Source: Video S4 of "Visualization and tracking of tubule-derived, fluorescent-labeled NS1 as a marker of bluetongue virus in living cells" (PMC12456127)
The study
The authors build recombinant bluetongue viruses whose non-structural protein 1 (NS1, a viral protein known to form tubules) carries a fluorescent tag at different positions, and follow NS1 in living infected BSR cells (a BHK-21 hamster cell subclone).

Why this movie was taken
It tests the role of cellular microtubules. Cells were infected for about 12 h with BTV1-NS1-552eGFP (eGFP at the C terminus of NS1) and treated with the microtubule inhibitor nocodazole (500 ng/mL). Green is NS1-eGFP; blue is Hoechst 33342 in nuclei; the grey background appears to be transmitted light (not stated in the paper). Single panel, laser scanning confocal microscope. Fields were chosen with cells that had just begun to show green or did not yet show it. Images were taken every 20 min; 43 frames would span about 14 h if every time point is kept. No clock is printed. Scale bar 20 µm.

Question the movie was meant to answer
Where is the NS1 signal in cells treated with a microtubule inhibitor, and does its distribution change over time?

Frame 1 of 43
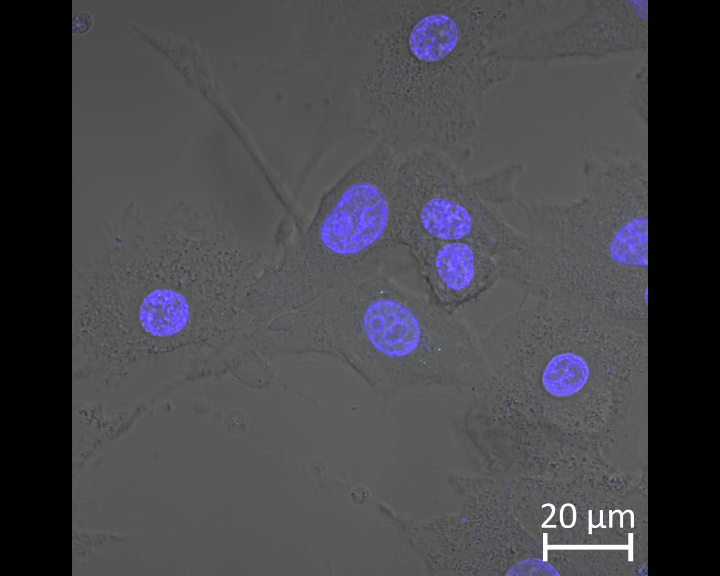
These BSR cells host bluetongue virus, a double-stranded RNA virus that replicates in the cytoplasm. There, viral cores transcribe the genome and host ribosomes translate the transcripts. NS1 is among the most abundant viral proteins; other work shows that it assembles into tubules and promotes viral protein synthesis [PMC3479040]. Here each NS1 carries eGFP at its C terminus, so the signal reports where NS1 accumulates, though a dot alone cannot show whether it has formed a tubule. Nocodazole binds tubulin and depolymerises microtubules, removing the tracks for dynein and kinesin. The experiment therefore asks whether NS1 still accumulates and spreads, or gathers, without that transport.

At about 12 h of infection, one central cell is in early NS1 expression: a few small, separate puncta and a very faint haze lie in its cytoplasm, some near the nucleus and others farther out, with none evident inside the nucleus. The puncta are probably small NS1 assemblies. Its nucleated neighbours show no detectable NS1; they may be uninfected or at an earlier stage. A slender process above them, and the body it leads to, carry a few specks barely above background, possibly early NS1. The cells remain spread and attached, with intact interphase nuclei, so neither overt virus-induced damage nor the rounded mitotic arrest known from nocodazole is evident. Microtubules are unlabelled, so their loss is inferred from the treatment.

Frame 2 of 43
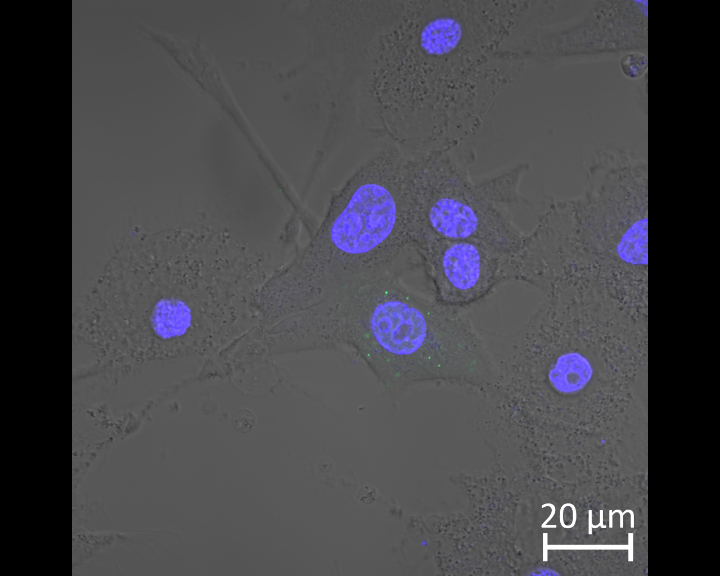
The infected cell appears to be making more NS1: the cytoplasmic haze is slightly stronger, and more puncta surround the nucleus, including two along its upper right side where none stood out before. Continued translation from viral transcripts would supply a dispersed NS1 pool, from which small assemblies probably nucleate at several sites. The puncta remain separate and small, neither gathering at one perinuclear site nor entering the nucleus. Scattered assembly is what local synthesis and diffusion without microtubule tracks would give, but this early stage has no untreated comparison.

Several NS1-negative neighbours change more abruptly. The nuclei of the cells to the left and at the top lose about a third of their profile area in 20 minutes and stain more densely with Hoechst, while the infected nucleus and the large one above it shrink by only about 5%. A focal shift common to the field cannot explain that difference, so their chromatin is probably condensing, from nocodazole, light, dye or an infection not yet making visible NS1. The neighbour to the right shrinks less, but a round Hoechst-free space opens in its nucleus. All these cells stay flat and attached.

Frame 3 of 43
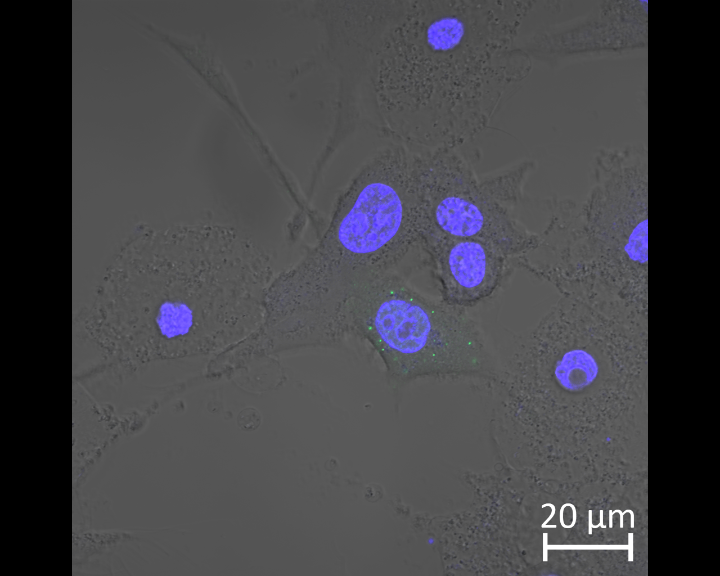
The infected cell continues to build up NS1, and its assemblies appear to hold their positions. The three puncta along the upper right of the nucleus, and another below and to its right, sit almost where they did relative to the nucleus 20 minutes ago. Such a shared arrangement makes them probably the same assemblies. Their persistence fits assemblies held by crowded cytoplasm or anchored to something, with no microtubule transport to move them. Net stillness does not prove this, because brief excursions between images would be missed.

More sharp puncta now lie to the left of the nucleus, where blurred spots lay before, and one is bright farther out. Growth from newly translated NS1 is plausible, but some probably just came into focus. There is still no perinuclear gathering.

The nuclei of the left and top neighbours shrink by a further sixth or so and lose their mottled texture, while the infected nucleus keeps its size; this strengthens the case for progressive chromatin condensation in NS1-negative cells. The Hoechst-free space in the right neighbour's nucleus widens. The infected cell remains spread.

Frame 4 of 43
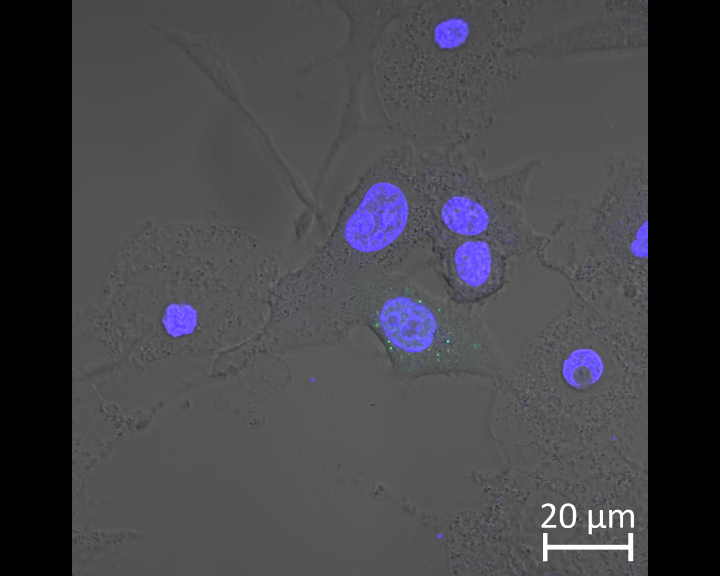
The infected cell seems to be seeding more NS1 assemblies, now mainly in the broad cytoplasm just below and to the right of its nucleus. Several small puncta lie there where only a few stood out before, and one is distinctly brighter, roughly where a faint spot sat 20 minutes earlier. Ongoing translation would let a small assembly grow by capturing newly made NS1, though that spot may simply have come into better focus.

The earlier landmarks mostly hold: the pair on the lower left of the nucleus, two on its upper right and one below right keep nearly the same positions relative to it, extending the evidence for low net mobility. The outermost bright punctum has become a blurred spot in about the same place, so it more likely left the focal plane than dissolved.

The new puncta remain separate. A few overlie the nuclear profile, most likely in thin cytoplasm above or below the nucleus, though one plane cannot exclude nuclear entry. The slender body carries very faint, out-of-focus NS1 specks; the other neighbours lack detectable NS1. The left and top neighbours' nuclei now have about half their starting area, and the right neighbour's chromatin is being pushed into a crescent beside its enlarging Hoechst-free space.

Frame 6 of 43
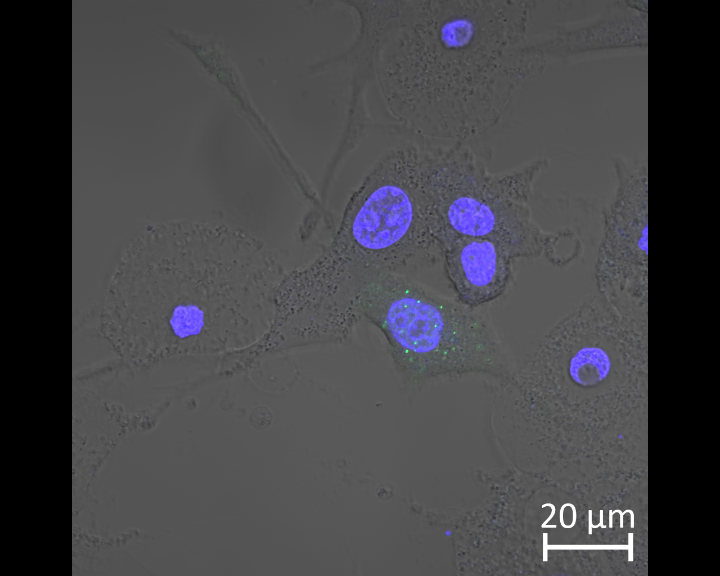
The infected cell keeps building its NS1 pool: the cytoplasmic haze strengthens, and distinct puncta now surround the nucleus, including a bright one just above it. More of them overlie the nuclear profile than before, still most likely in thin cytoplasm above or below the nucleus within the optical section.

The lower-left pair draws together, then leaves one bright punctum slightly farther along the nuclear edge. Merger is possible, though one partner may have moved out of focus or over the nucleus. If these are the same assemblies, they shifted by a micrometre or two, so low mobility does not mean fixed; diffusion, actin-driven flow or cell movement could move them without microtubules.

The specks in the slender cell at upper left have strengthened into recognisable puncta, so NS1 is accumulating there too, well behind the central cell. The other neighbours still lack clear signal. The large nucleus above the infected cell, stable until now, loses about a tenth of its area in these 40 minutes, and the top neighbour's nucleus shrinks further, so nuclear shrinkage is spreading among NS1-negative cells.

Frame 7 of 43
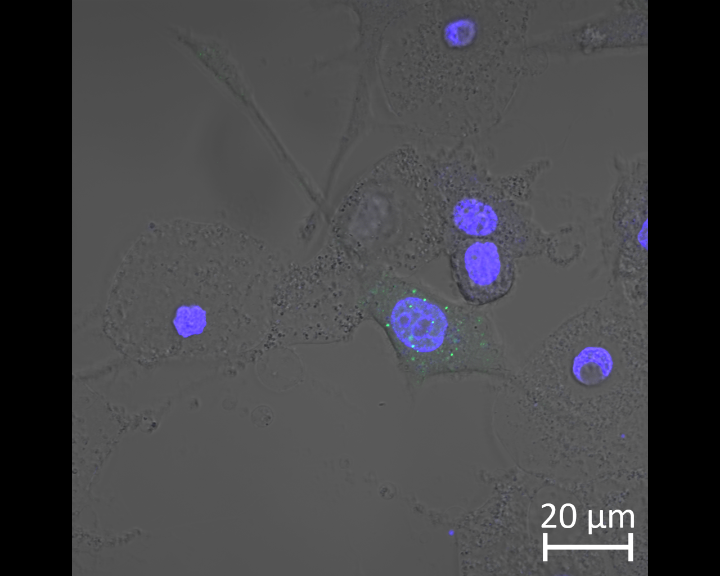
The infected cell largely keeps its NS1 arrangement: the three assemblies above the nucleus hold their spacing as nucleus and puncta shift together by a micrometre or so, supporting retention in the surrounding cytoplasm. The punctum on the left nuclear margin and one below right are sharper and brighter. Both could be growing by capturing newly made NS1, but a small focal change would look the same. The bright lower-left punctum cannot be matched confidently. There is still no perinuclear gathering.

The abrupt change is in the NS1-negative neighbour above left, whose large nucleus, already shrinking, loses its sharp Hoechst signal while adjacent nuclei stay sharp. A pale, blurred mass remains there, so the nucleus has probably lifted out of the optical section. In the same 20 minutes its cytoplasm turns pale, with granules standing out separately, yet the cell keeps its spread outline. Mitotic rounding would pull that outline in, and no condensed chromosomes are visible, so the cell has more probably leaked or lysed and let its nucleus detach. Simple displacement of the nucleus in a living cell remains possible.

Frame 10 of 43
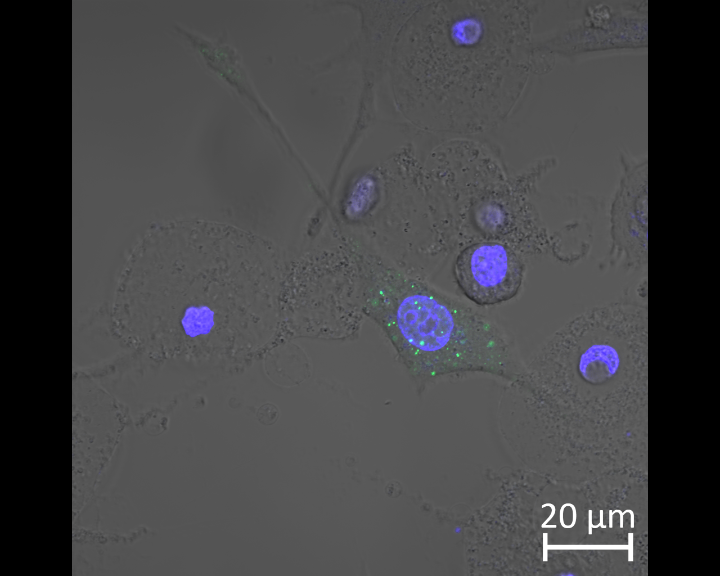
The infected cell is now enlarging its NS1 assemblies as well as adding to them. Over this hour, a punctum overlying the lower part of the nucleus goes from a diffuse spot to the largest bright one, and two in the cytoplasm to the right also strengthen. Capture of newly made NS1 or fusion of small neighbours would do this; focus may contribute. New puncta appear toward the left end and near the lower cell edge, so assembly remains dispersed, with no collection beside the nucleus. The slender cell's signal strengthens too, supporting slower accumulation there.

The neighbour above left now looks dead. Its nucleus comes back into view at the cell's margin as a compact, granular oval of about 40 µm², roughly a quarter of its area before it blurred, while the flat body around it stays pale and empty. Displacement alone would not shrink a nucleus that much, so it has probably collapsed after the cell lysed. The upper nucleus of the adjacent pair, which has been shrinking as well, then blurs out abruptly in the same way, and the cell around it clears. The pair's lower cell rounds somewhat, but its nucleus keeps its size, without visible chromosome condensation.

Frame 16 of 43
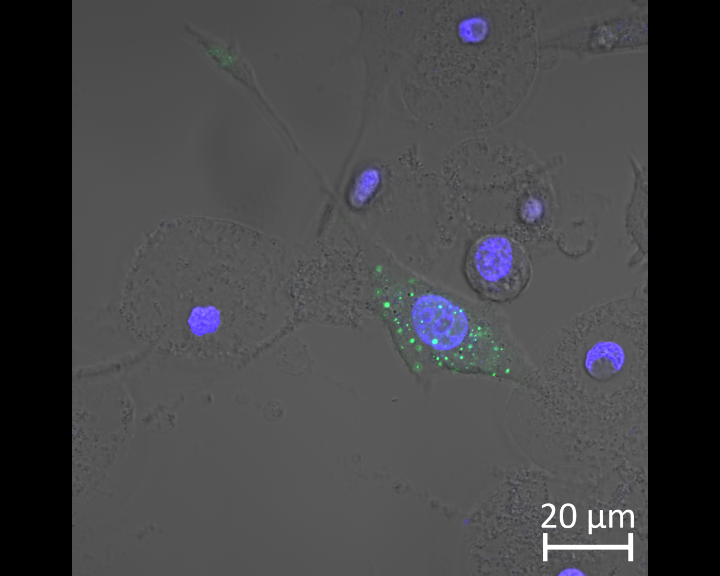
The infected cell has moved into much heavier NS1 accumulation, adding new assemblies while enlarging old ones. The rise is modest over the first 40 minutes, then clearer, and its total signal roughly doubles over the two hours: many puncta fill the cytoplasm to the right of and below the nucleus, and those toward the left end brighten. Continued viral translation probably feeds both nucleation and growth, although focus changes could sharpen some puncta. The large punctum over the lower nucleus persists and brightens without visibly absorbing its neighbour, favouring growth by NS1 capture there. Even now the assemblies stay separate, from beside the nucleus to the cell edges, so NS1 fills the cytoplasm without perinuclear gathering under presumed microtubule loss.

The slender cell's signal also strengthens but stays far weaker. Above the infected cell, the upper nucleus of the pair settles at its cell's margin as a small, dense body of about 25 µm², a quarter to a third of its size before it blurred, in a cell that is now flat and cleared. That repeats the collapse of the large nucleus beside it and points to death rather than displacement. The rounded lower cell keeps an interphase-like nucleus of unchanged area, arguing against mitotic arrest. The other neighbours still lack clear NS1.

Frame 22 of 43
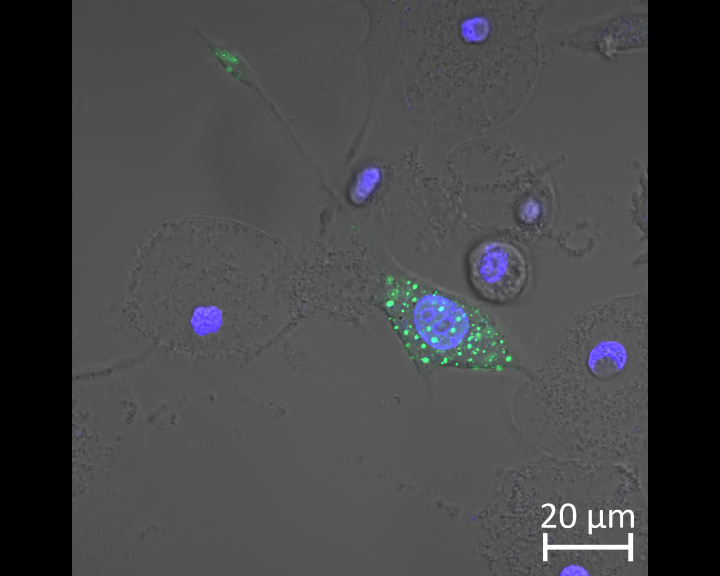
The infected cell is now putting much of its NS1 into larger assemblies. Over these two hours, puncta brighten and thicken throughout the cytoplasm, most clearly from the middle of the interval onward, and the haze between them also rises. Synthesis is therefore probably outpacing capture of NS1 into puncta. Focus explains part of it: the ring-like spot at the lower cell edge becomes a solid punctum. The large assembly over the lower nucleus keeps its place, and growth from nuclear rim to cell edge still produces no single perinuclear mass. The cell's ends draw in slightly, but its nucleus stays intact.

The slender cell follows the same course later, its faint specks giving way to a few bright assemblies. A weak NS1 signal also appears beyond the infected cell's upper-left end, either in a thin extension or in a neighbour.

The rounded NS1-negative cell's nuclear profile shrinks and becomes irregular, so I would now leave early death or delayed mitotic entry open; tilting is also possible.

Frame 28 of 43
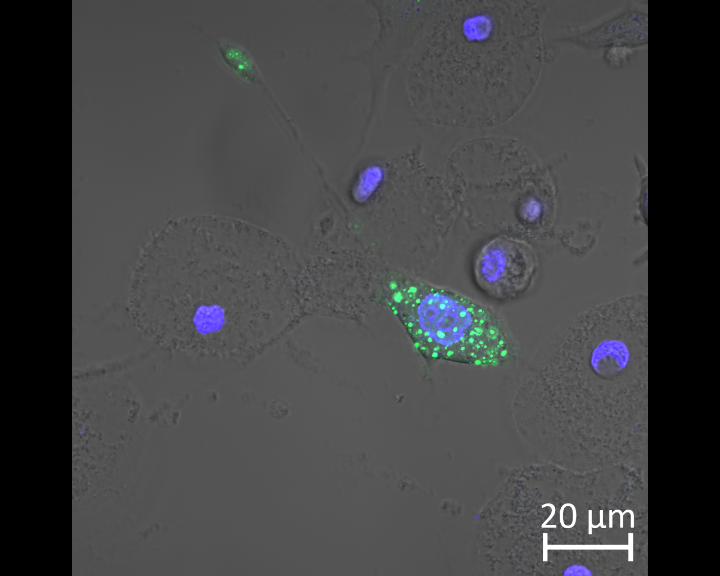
The infected cell now seems to be consolidating NS1 as well as adding to it. Within the first 40 minutes, separate puncta at its upper-left end give way to thicker, irregular clumps that persist, suggesting contact or fusion there, though growth and focus could contribute. Elsewhere assemblies remain separate and enlarge more gradually, mainly to the right of the nucleus. The cell's right tail withdraws and its body shortens, probably concentrating puncta in that end too, since contractile crowding needs no microtubule transport. There is still no single perinuclear mass.

The slender body becomes shorter and broader, with a stronger NS1 haze. I should qualify calling it a separate, later-infected cell: it shows no Hoechst-stained nucleus, and its long process points toward the infected cell, with faint NS1 specks along the gap. It may be a distant extension of that cell, though continuity is unproven.

The rounded neighbour's nucleus becomes smaller and sits to one side without visible mitotic chromosomes, favouring displacement or early degeneration over mitosis.

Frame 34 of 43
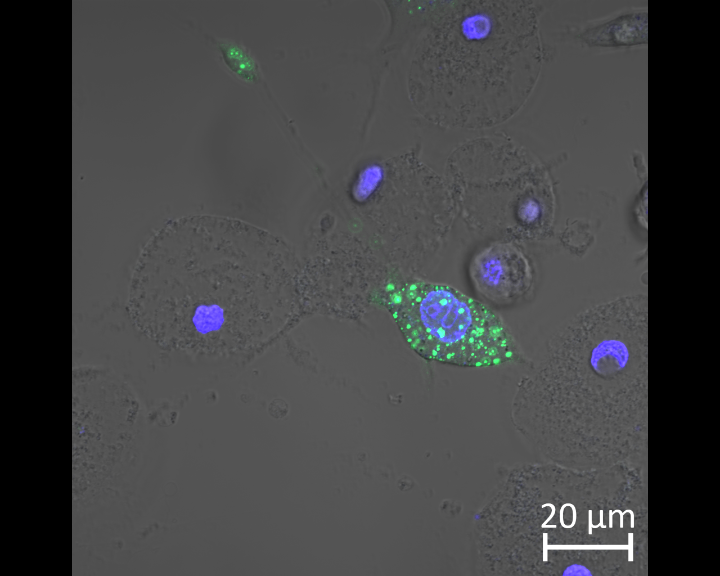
The infected cell has slowed visible remodelling of its NS1 pattern. Over these two hours, the clumps at the upper-left end and many assemblies around the nucleus persist, with only slight thickening. Translation may be slowing, or new NS1 may mainly join existing assemblies; bright puncta near display saturation could hide further growth. Even at this density, NS1 remains dispersed, without a single perinuclear mass. The cell's lower margin becomes more rounded, but it stays attached with an intact nucleus.

A cell at the upper field edge now shows a small group of NS1 puncta, most evident in the last 40 minutes. It probably reached detectable expression later, through delayed progression or secondary infection, although movement into view could contribute.

The rounded NS1-negative neighbour's Hoechst signal shrinks and resolves into small clumps during the first hour, then remains clumped. This reopens the mitotic possibility I had downgraded: nocodazole-arrested chromosomes, dying chromatin or a grazing section through a displaced nucleus could look like this.

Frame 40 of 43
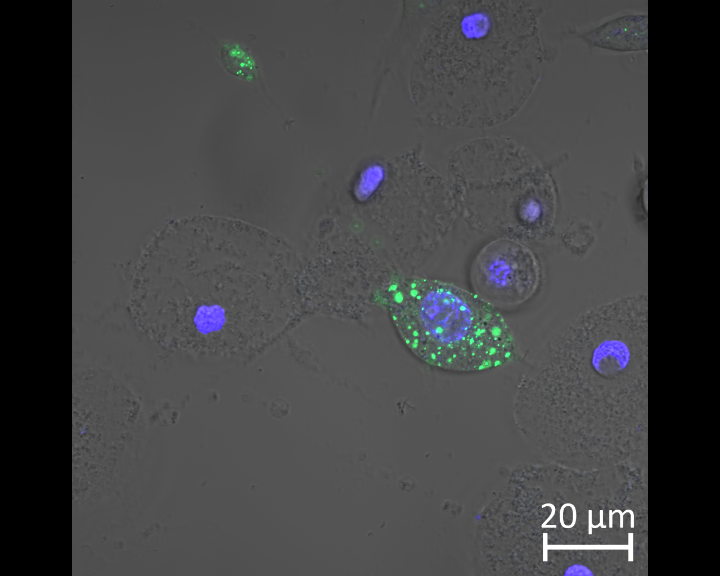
The infected cell is swelling and rounding while its NS1 stays dispersed. Its lower and right margins bow outward gradually and its projected area grows by about 5%, so contraction cannot be the main cause; water entry through a failing membrane, with weakened adhesion, is more likely, and infection, nocodazole or both could contribute. The upper-left clumps persist and assemblies still extend from nucleus to cell edge without forming a single mass. They are also the stillest they have been, shifting only about 0.2 µm in 20 minutes against about 0.5 µm while the cell was filling, perhaps because they are larger and more crowded. The NS1 signal in the optical section falls by about a sixth while that of the slender body rises by about a quarter, so bleaching is an unlikely cause; a thickening cell carrying assemblies out of the section would do it. A ring-like spot at right becomes solid and some puncta over the nucleus fade, as that would predict. Late on, the nuclear rim turns ragged, from that shift or early chromatin change.

The rounded NS1-negative neighbour becomes nearly spherical while its Hoechst-stained clumps persist without spreading into a plate or separating. This now favours nocodazole-type prometaphase arrest over simple displacement, though dying chromatin remains possible.

A cell at the upper-right edge shows a few faint NS1 puncta from about frame 36, brighter by frame 40, probably another late onset. The slender body's process becomes barely visible, so its connection to the infected cell remains unproven.

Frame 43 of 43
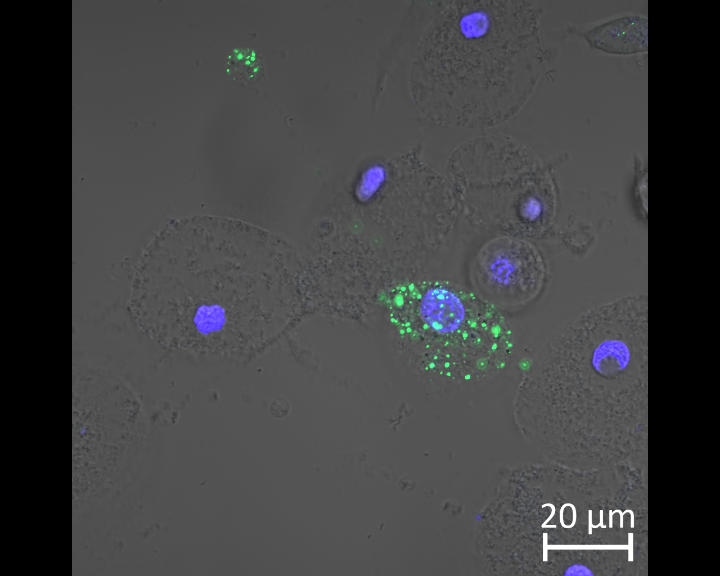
The infected cell probably lyses in the first 20 minutes: its refractile edge fades, a pale swollen margin bulges below, and the NS1 haze between assemblies drops by about a third, then a little further. A ruptured membrane would release soluble NS1 but retain large assemblies. Those stay scattered but are no longer still: after allowing for a general shift, they move about 0.7 µm in each of the first two 20-minute steps, roughly three times as far as before, then less, as expected when a swollen cytoplasm loses its support and settles. The nucleus becomes rounder and loses a quarter of its area, mostly in the second step, so the earlier swelling and ragged nuclear rim were probably pre-lytic. One punctum now lies just outside the former right tip, perhaps released or left on a retraction remnant. Virus, nocodazole or both could be responsible.

The slender body rounds and loses its process in the same step, then its haze fades over the next 40 minutes, leaving puncta in a round ghost. This shared timing modestly favours cytoplasmic continuity with the infected cell, though coincidence remains possible. The rounded neighbour keeps clumped chromatin without separation, consistent with arrest.

Across the movie, NS1 accumulates and enlarges in dispersed assemblies without forming one perinuclear mass. Intact microtubules therefore seem unnecessary for assembly. Their effect on distribution is only suggested: untreated cells infected with the same virus in the paper's companion movie hold larger, irregular patches, some beside the nucleus, but at a different stage and in few cells.

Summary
Bluetongue virus transcribes and translates its genome in the cytoplasm, so NS1-eGFP reports viral protein build-up there. At about 12 h of infection (frame 1), one cell holds a few NS1 puncta and faint haze. Over the next 3 h, puncta appear around its nucleus and out to its edges. From about 5 to 9 h of imaging (frames 16-28) they multiply and enlarge, probably by capturing newly made NS1 and sometimes by fusing, while the cell shortens. The signal in the optical section peaks at about 10 h and visible remodelling slows. The cell then swells and rounds, and probably lyses at about 13 h 20 min: the haze falls and scattered assemblies remain. A few other cells show NS1 later.

Several NS1-negative neighbours deteriorate early. Two nuclei halve in area within the first hour while the infected nucleus keeps its size, so this is condensation rather than focus, and a third develops a growing Hoechst-free space. Two more cells clear abruptly at about 2 h and 3 h and their nuclei collapse to about a quarter to a third of their former area, probably lysis. One neighbour rounds with clumped chromatin, consistent with nocodazole arrest.

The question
NS1 is cytoplasmic, in separate puncta from beside the nucleus to the cell edge. Puncta overlying the nucleus probably lie above or below it. Over time NS1 increases and its assemblies enlarge (frames 4, 10, 16, 22 and 28), with local clumps at one end, but it never forms a single perinuclear mass, even through swelling and lysis (frames 40-43). In frames 16 to 43 no single clump holds more than about a fifth of the NS1 in bright assemblies. The dispersed pattern persists while amount and assembly size change.

The movie answers the descriptive question clearly for one cell, but the role of microtubules only partly. In the untreated companion movie of the same virus, two cells had about a third to nine tenths of such NS1 in one connected patch, and untreated cells of another tagged virus gather it beside the nucleus. Other work finds NS1 concentrated at the centrosomal region of infected BHK-21 cells [PMC3874736]. Together these suggest that microtubules help gather NS1 rather than assemble it. However, cells, stage and imaging differ, microtubules are unlabelled, and 20 min intervals miss rapid movement.

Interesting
1. NS1-negative neighbours condense their nuclei by frame 4 or lyse by frame 10, and their flat outlines then hardly change. They may have died from drug, light or infection, so lacking NS1 need not mean uninfected. Dying cells are also present in the untreated companion movie, so nocodazole need not be the only cause. Moderately confident. Test with a viability dye, mock-infected and dye-free controls, and viral RNA staining.

2. The assemblies slow from about 0.5 to 0.2 µm per 20 min as they crowd the cell, then move about three times farther at lysis, when the haze drops but rounded puncta remain (frames 40-43). This suggests a soluble NS1 pool and stable assemblies held by cytoplasm; no tubules are resolved. Confident about the retention, unsure of the structure. Test with FRAP, controlled permeabilisation and correlative electron microscopy, comparing tag positions.

3. The slender body, with no visible nucleus, bears faint specks from the start, as does its process toward the infected cell. It gains NS1 later, then rounds and begins losing its haze as that cell lyses (frames 10, 28 and 43). It may be a distant extension receiving or translating NS1 locally. Low to moderate confidence. Test with a membrane label, photoactivation in the main cell, and severing the process.

